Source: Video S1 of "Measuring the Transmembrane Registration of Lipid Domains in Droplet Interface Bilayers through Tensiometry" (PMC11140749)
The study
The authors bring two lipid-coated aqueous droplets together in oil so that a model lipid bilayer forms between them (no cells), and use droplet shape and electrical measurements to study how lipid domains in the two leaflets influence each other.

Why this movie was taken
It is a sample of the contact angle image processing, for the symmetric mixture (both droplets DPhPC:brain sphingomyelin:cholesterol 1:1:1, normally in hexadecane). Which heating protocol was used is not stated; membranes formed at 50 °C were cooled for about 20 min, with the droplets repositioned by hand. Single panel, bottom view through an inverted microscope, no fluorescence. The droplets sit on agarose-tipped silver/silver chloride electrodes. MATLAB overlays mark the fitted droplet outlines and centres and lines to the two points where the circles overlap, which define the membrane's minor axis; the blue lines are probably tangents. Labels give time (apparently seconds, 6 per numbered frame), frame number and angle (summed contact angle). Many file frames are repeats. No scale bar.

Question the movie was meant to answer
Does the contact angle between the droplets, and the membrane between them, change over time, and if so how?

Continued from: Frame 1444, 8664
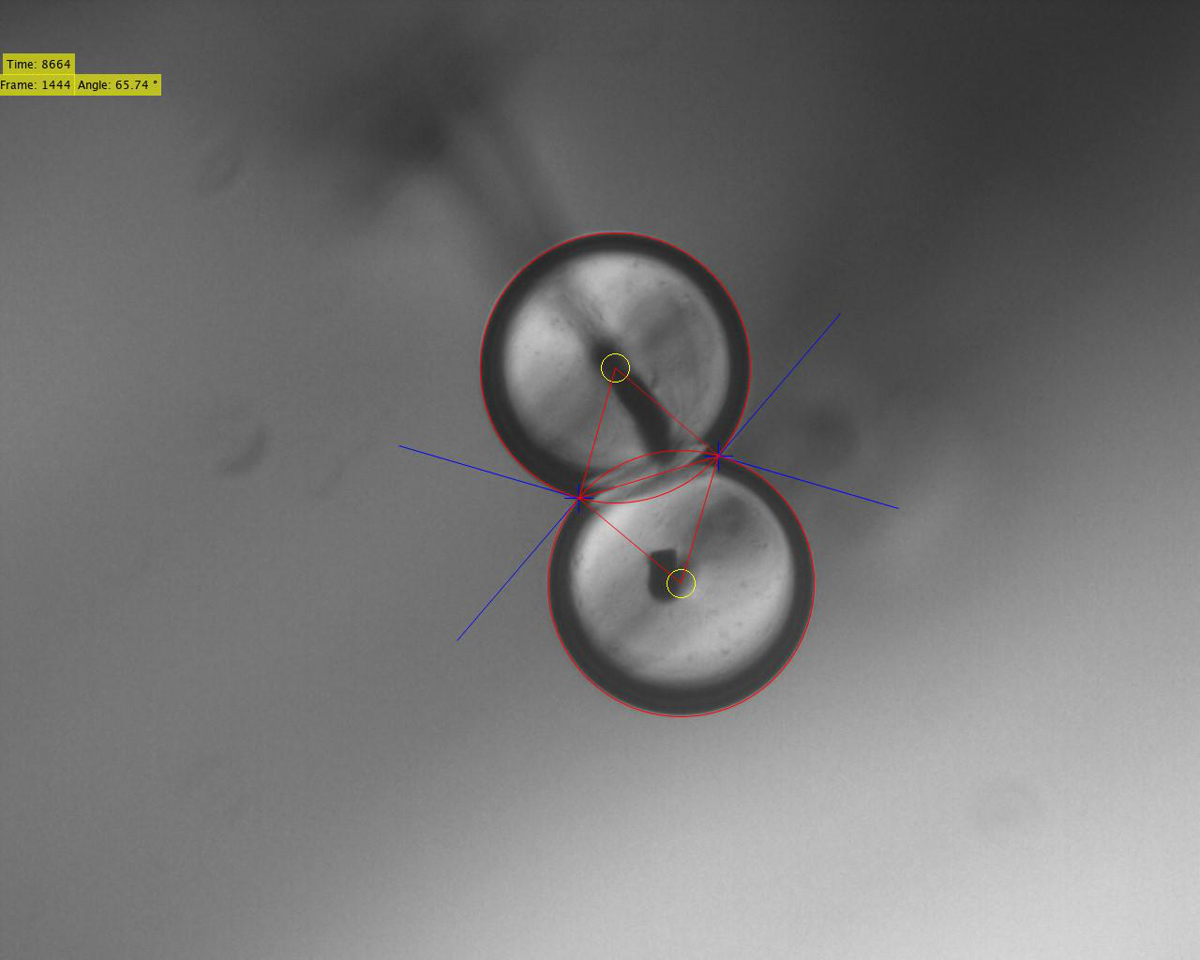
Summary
DPhPC, sphingomyelin and cholesterol coat each water droplet as a monolayer. Where two monolayers meet, they expel oil and their tails pair into a bilayer. At equilibrium the bilayer's tension balances the pull of the monolayers, so the angle reports the ratio of these tensions.

At clock 6–24 the droplets barely touched (8.33°, then 0.91°). The monolayers zipped together to about 23° by 42 and held mostly at 26–31° until 330, then partly unzipped to 22.67° by 384 as one electrode swung its droplet sideways. The angle then rose to about 37° by 546, 43° by 672 and 48–50° by 1230. Most of that rise came in steps coinciding with electrode moves at about 402, 438, 546, 834, 1032 and 1212–1230. After 1230 no electrode jump is seen. The angle crept from a typical 51° at 2328 through 60° at 6180 to 65–66° at 8664, with single readings usually scattering by 1–2° and at most 4°.

Over the movie the contact widened from under a tenth to 54% of a droplet diameter. Bilayer tension fell from almost 2.0 to about 1.7 times monolayer tension, assuming equal monolayers and equilibrium. The membrane never ruptured and the droplets never fused. Probable drivers are early handling, then hexadecane leaving the membrane core, cooling, and growth or alignment of ordered domains.

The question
Yes: the angle and the membrane both change. Growth is fast and stepwise until about clock 1230, with one clear reversal at 384. Slow growth follows without a pause, visible in the frames at 2328 (50.26°), 4650 (56.47°), 6180 (60.44°) and 8664 (65.74°). The droplets' own edges show the same trend, and the distance between their centres falls by 18%, so it is not just a changing label.

The movie answers this clearly for direction and overall size, but only partly for the detailed time course. Loose fits and a fitted radius that flickers between fixed sizes blur small steps, and angles taken during or just after a push may not be at equilibrium. Pressing anchored droplets together enlarges the contact in other DPhPC bilayers in hexadecane (PMC4562232). No final plateau is established. The movie does not show why the tension ratio falls, nor whether domains align, since domains are unlabelled and there is no control mixture.

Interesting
1. The late creep does not decelerate: about 8° per hour overall from 2328 to 8664, and if anything faster after 6180 (about 9° per hour) than before 4074 (about 6). Simple oil drainage should slow, so domain coarsening, slow monolayer changes or electrode drift may contribute. The trend is fairly certain, its cause is not. Test: measure monolayer tension by pendant drop and membrane capacitance in parallel, with and without sphingomyelin and cholesterol.

2. The pair pivots at a nearly steady rate, from about 1° at 1230 to 17° at 8664. Both electrodes drift about a tenth of a droplet diameter, in opposite sideways directions, each with its droplet. Electrode drift may turn the pair, or growing adhesion may pull the droplets and their anchors. The rotation is clear, the mechanism a guess. One droplet also moves toward the membrane about three times as far as its electrode after 1230, so that electrode is not simply pushing it; the droplet may instead be re-centring after the earlier pushes. Test: repeat with one droplet free and electrodes tracked.

3. Both fitted droplets shrink about 2.5–3% in diameter over the movie, more than half of it by 1230. It could mean up to a tenth of the water lost to oil, concentrating the salt, or a focus change, since the dark rim inside each droplet also thickens. Confidence is low to moderate. Test: water-saturated oil and side-view volume measurements.

